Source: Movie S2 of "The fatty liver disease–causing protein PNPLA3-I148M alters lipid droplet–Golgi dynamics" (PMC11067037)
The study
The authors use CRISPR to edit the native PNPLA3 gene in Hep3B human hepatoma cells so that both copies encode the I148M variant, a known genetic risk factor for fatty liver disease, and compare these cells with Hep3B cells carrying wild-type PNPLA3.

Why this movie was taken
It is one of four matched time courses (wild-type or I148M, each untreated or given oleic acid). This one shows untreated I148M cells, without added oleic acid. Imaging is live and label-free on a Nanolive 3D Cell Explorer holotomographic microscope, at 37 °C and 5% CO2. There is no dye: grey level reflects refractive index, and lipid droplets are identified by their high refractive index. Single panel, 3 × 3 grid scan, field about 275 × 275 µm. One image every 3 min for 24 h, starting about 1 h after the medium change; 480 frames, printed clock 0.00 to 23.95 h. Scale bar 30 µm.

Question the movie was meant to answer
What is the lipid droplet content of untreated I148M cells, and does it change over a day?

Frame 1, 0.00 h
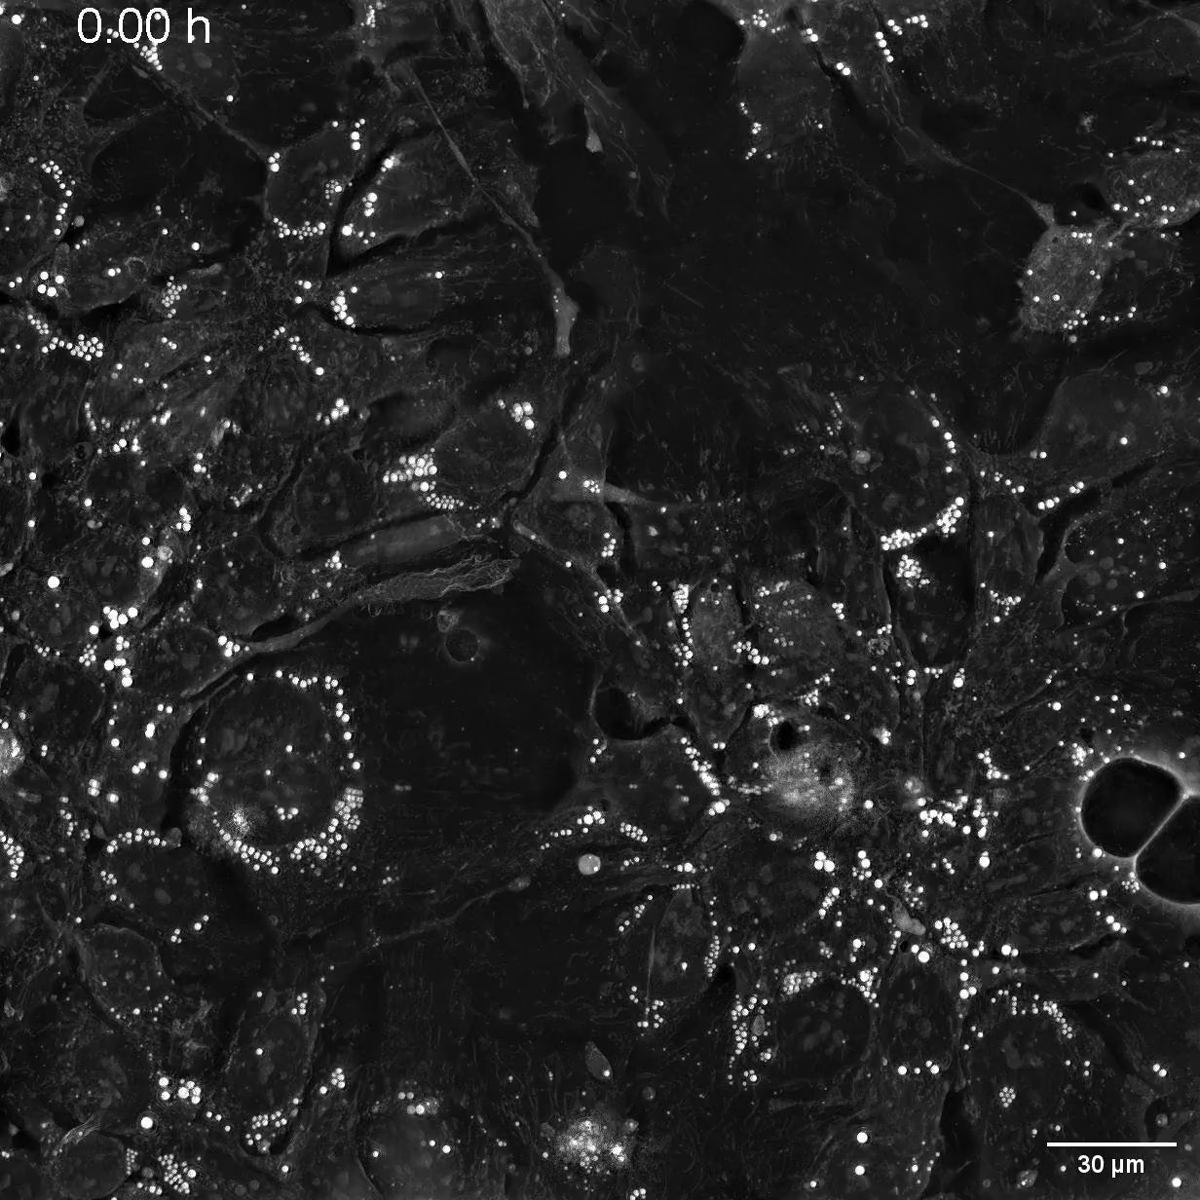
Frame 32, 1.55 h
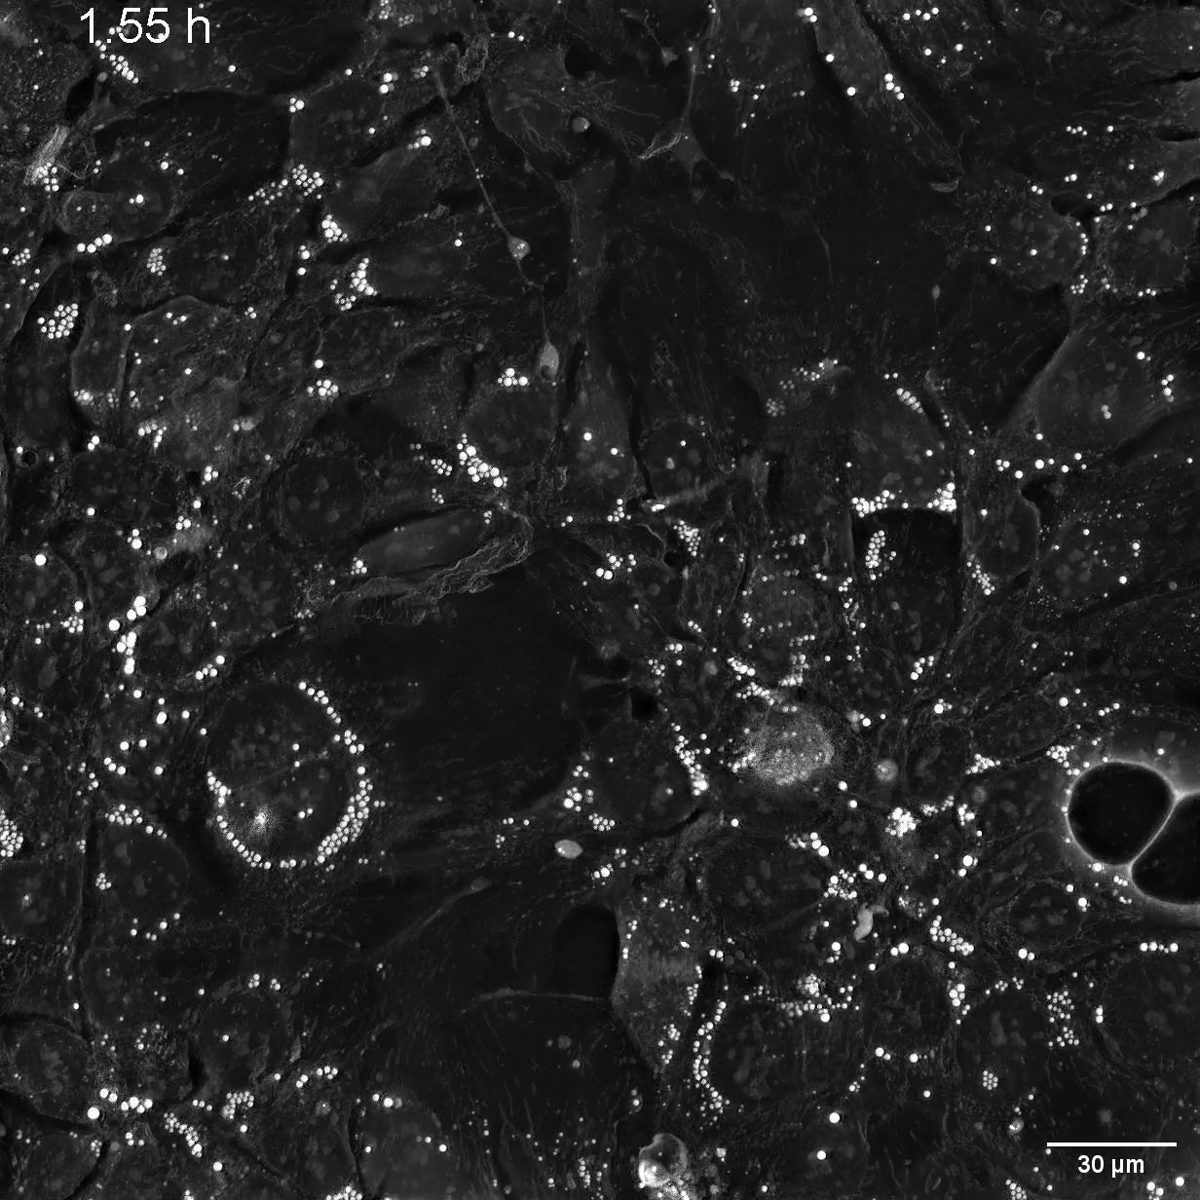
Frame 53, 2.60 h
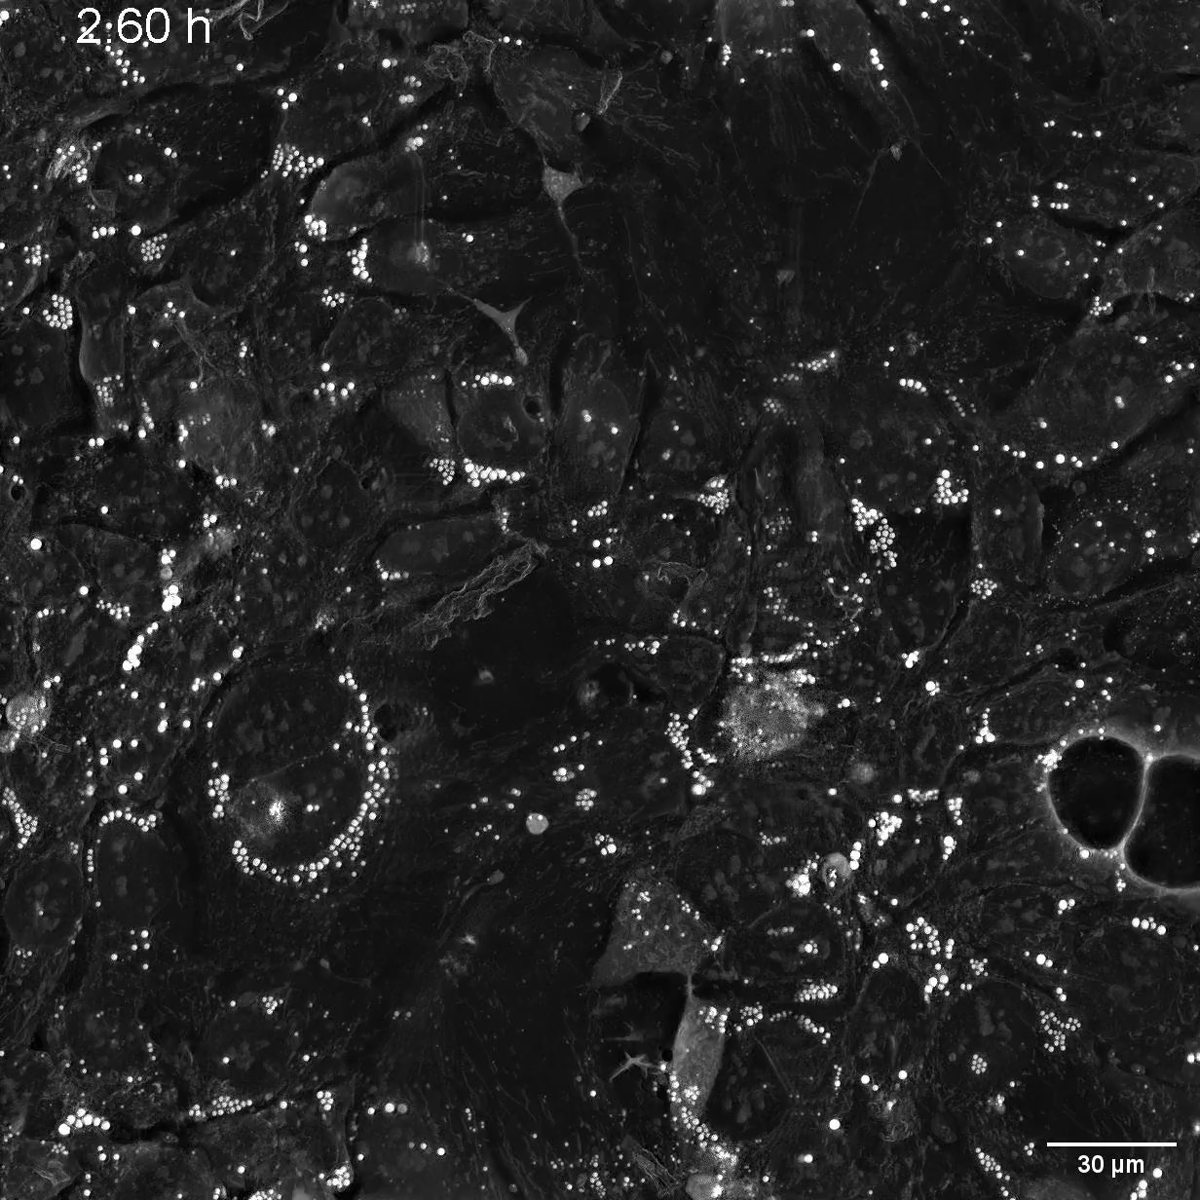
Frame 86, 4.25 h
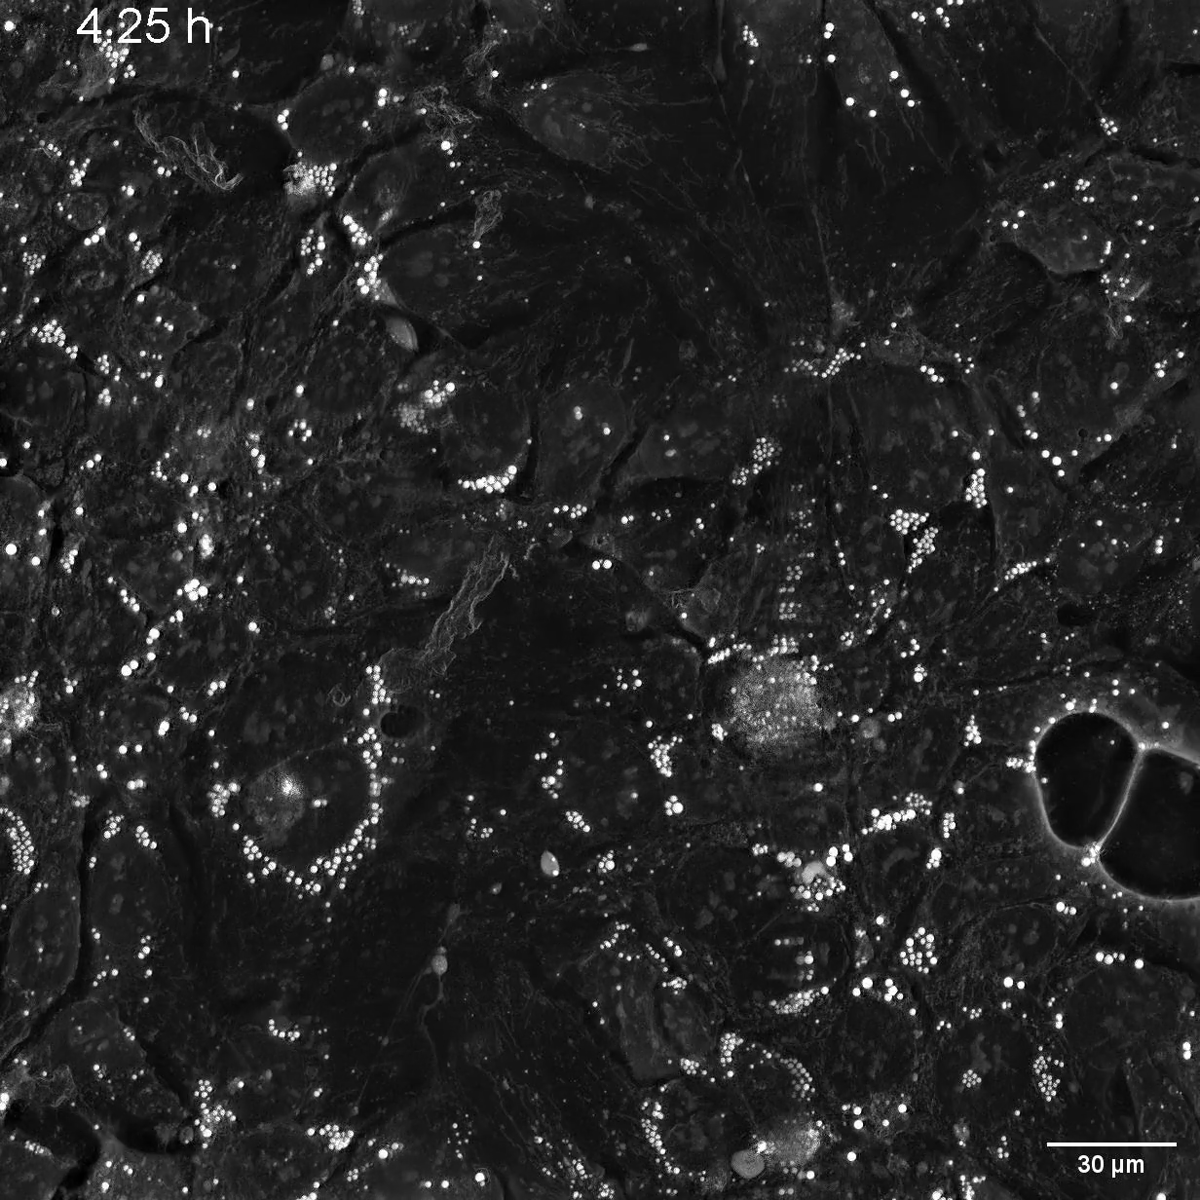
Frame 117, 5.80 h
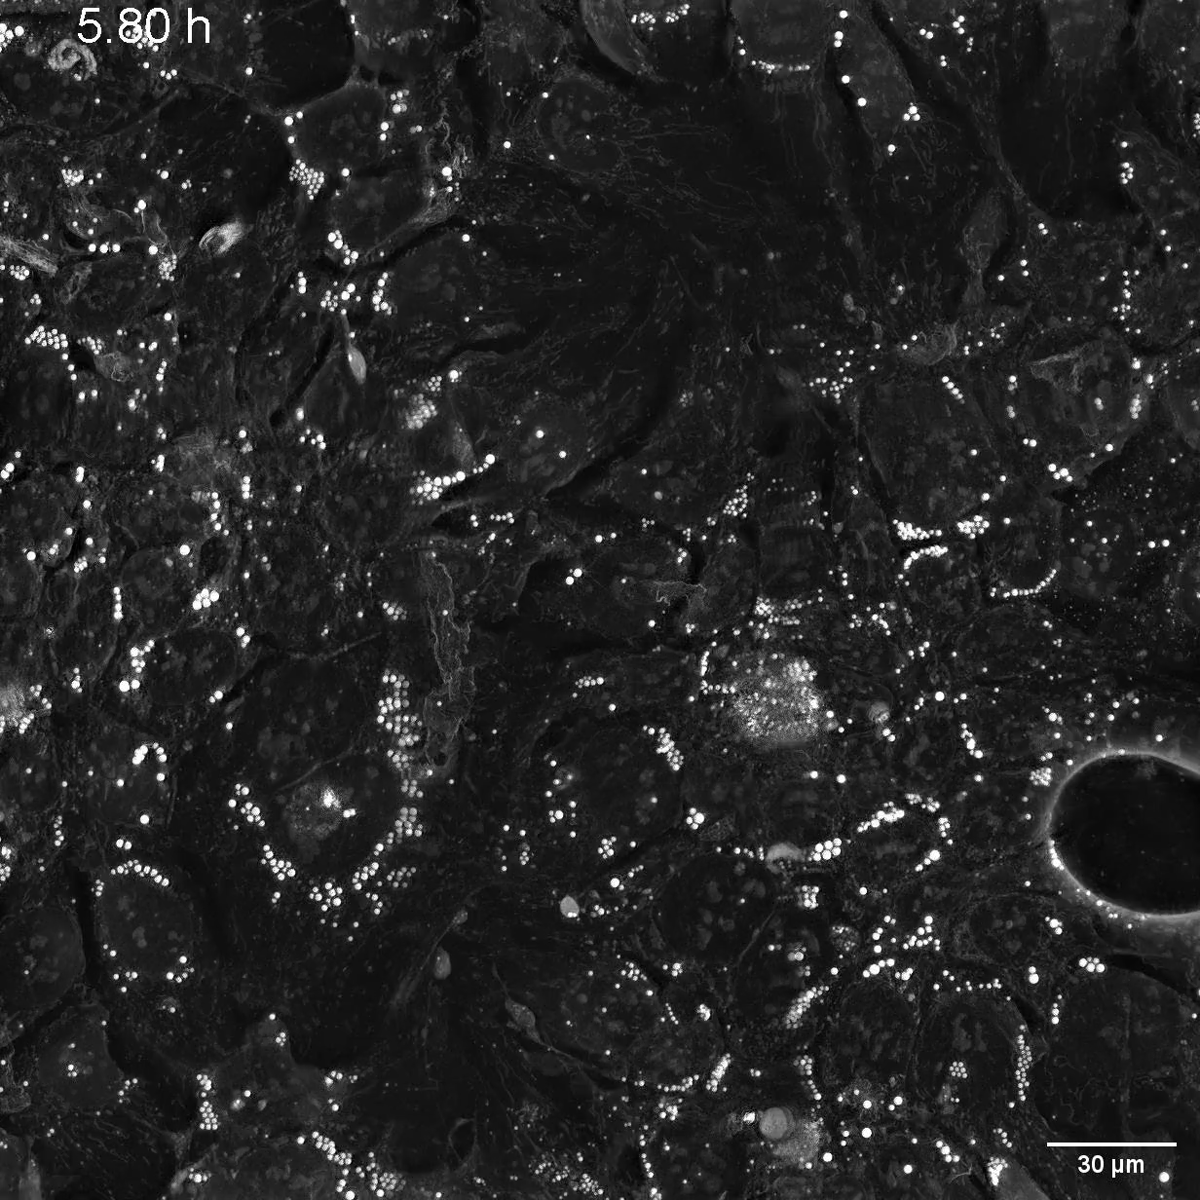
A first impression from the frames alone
Short-lived closed ring on a thin area, possibly a circular dorsal ruffle, not covered by the notes. Seen: at 1.35 h a closed oval ring of raised index, tens of micrometres across and uneven in thickness, lies over the dark flat area. It is absent in the sampled frames at 0.65 h and 1.55 h, so it disappears within about 12 min. At 2.05 h a fainter grey curved band lies beside the watery compartments and is absent at 1.55 and 2.60 h. Established: circular dorsal ruffles are actin rings that form on spread cells, often after growth-factor stimulation, close within minutes and can feed macropinocytosis. Inference: fresh medium may have triggered them, giving these cells a bulk route for taking in medium and possibly lipid without added oleic acid. A floating, out-of-focus body is a serious alternative, and the dark area may be a thin cell sheet or bare substrate.

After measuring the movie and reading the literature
Membrane ring ruffles on untreated human hepatoma cells
A wall-like ring about 45 µm across appears on the thin part of one hepatoma cell, writhes for about 40 minutes and shrinks away; it is most likely a circular dorsal ruffle, a structure already reported in this cell line.

Identity here rests on shape and behaviour: no actin marker, z-stack or inhibitor exists, and the cause is untested.

What is seen: on the thin, droplet-poor part of a cell sheet beside a large droplet-ringed nuclear region, a raised ring appears between frames 17 and 18 (0.80-0.85 h). It stands like a curtain, 4-7 µm wide and about 45 x 37 µm across, and takes a new outline every 3 min: oval, bean, open horseshoe. Between frames 29 and 30 its hull falls from 1118 to 497 µm²; at 31 only faint patches remain and at 32 nothing. The first reader saw only its final stage; it lived about 40 min.

A floating body is a poor explanation. Consecutive ring masks overlap by only 0.06-0.46 while the neighbouring cell shifts about 0.2 µm per frame, and the object shrinks inward instead of leaving. The substrate is cell, not glass: the sheet is steady at grey 19, real gaps reach 1-10, and it carries faint fibres and a vacuole.

The form fits a circular dorsal ruffle. A second cell, in oleic acid-treated I148M cells (S4), strengthens this: a 17 µm ring appears at frame 292, a dark vacuole lies inside its outline from 293, the ring returns at 296, and the vacuole shrinks by about 304. That is the expected ruffle-to-macropinosome sequence, seen once. It is weakened by another vacuole at frame 307 with no ring seen before it. The main ring left no new vacuole; the one beside it was present at frame 1. The fainter bands near the watery compartments recur from frame 35 to 46 but are too weak to assign firmly.

Fresh medium as trigger is not supported: onset is about 1.9 h after the exchange, whereas growth-factor ruffles in Hep3B peak at 5 min and wane by 30 min, and the S4 ring is at 14.55 h. Lipid uptake was not tested. No ring was found in the two wild-type movies, but two ring-bearing cells in four movies and a search weak over droplets allow no comparison of genotypes.

The source paper mentions no ruffles in the text, Figs 1 and 4 or supplement text examined. But Hep3B already makes these ruffles, rarely even in plain culture (PMC9264614), and long-lived stalled ruffles and closure into macropinosomes are known in other cells (PMC5481797; PMC4289068). Real, but ordinary for this line; only the live, label-free time course of two cells may be new.

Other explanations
Floating or out-of-focus body (about 4%). For: sudden appearance, no z-stack. Against: stays over one sheet for 13 frames, changes shape each frame, shrinks inward, sharp edges.
Large blebs or a neighbouring cell's edge folding over the sheet (about 4%). For: a ruffled neighbour edge lies just above and touches the ring in some frames. Against: the ring is free of it in most frames and encloses the sheet centrally.
Stitching, reconstruction or compression artefact (<1%). Against: 13 successive frames, not along straight seams, surroundings unchanged.
Rim of a giant vacuole or transcellular hole (about 1%). Against: interior only 1-2 grey levels below baseline, unlike real gaps, and no hole is left.
For the faint bands: cytoplasm pushed up around tense vacuoles, or out-of-plane material (about 45%). For: weak contrast, some last one frame, close to the bright vacuole rim. Against: arcs enclosing darker pockets at frames 35 and 42.
For the S4 vacuole: an existing vacuole moving into focus (about 25%). For: a later one at frame 307 without a seen ring. Against: it appears one frame after, and inside, the ring.

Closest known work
Nearest: PMC9264614 (opened): CDRs in Hep3B after EGF or insulin, and rarely in ordinary culture without stimulation (Fig. 1H); upright, interrupted walls by SEM; formed within 1 min, peak 5 min, decline by 30 min; not in HepG2, Huh7 or LO2. Same line and structure. Differs: fixed, actin-stained; no live life history or vacuole formation in the passages read. What is left as new: a live, label-free time course of 2 Hep3B ring-bearing cells.
PMC4289068 (opened): live fibroblast CDRs, spontaneous in serum medium, width about 5 µm, shape and lifetime set by cell shape, repeated firing at one site. Differs: cell type.
PMC5481797 (opened): CDRs collapse to macropinosomes; pinned CDRs outlive normal ones, oscillate and fail to form macropinosomes, like the long main ring. Differs: cell type.
PMC8854584 (abstract only): hypoxia-induced macropinocytosis in liver cancer cells.
PMC6705860 (abstract only): actin waves in microglia, optical diffraction tomography.
PMC8355319 (abstract only): ruffles to macropinosomes by light sheet.

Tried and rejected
Automatic searches for transient ring shapes in all four movies found the main ring, with the lowest filled fraction in checks (0.53-0.56), but otherwise mainly dividing cells, moving vacuoles and droplet belts. A hole-based search re-found it (frame 27) and added the S4 ring and the faint frame-46 band. These searches missed the S4 ring in checks, so small rings can be missed. Checks returned no usable result (probably the time limit). An S4 candidate at frame 77 was droplets and debris. Early frames of S1, S3 and S4 by eye at low magnification: no ring seen. The mask of a check after frame 36 picks up encroaching cells and was discarded. S4 ring and vacuole sizes (17 and 4 µm) are read by eye from a check.

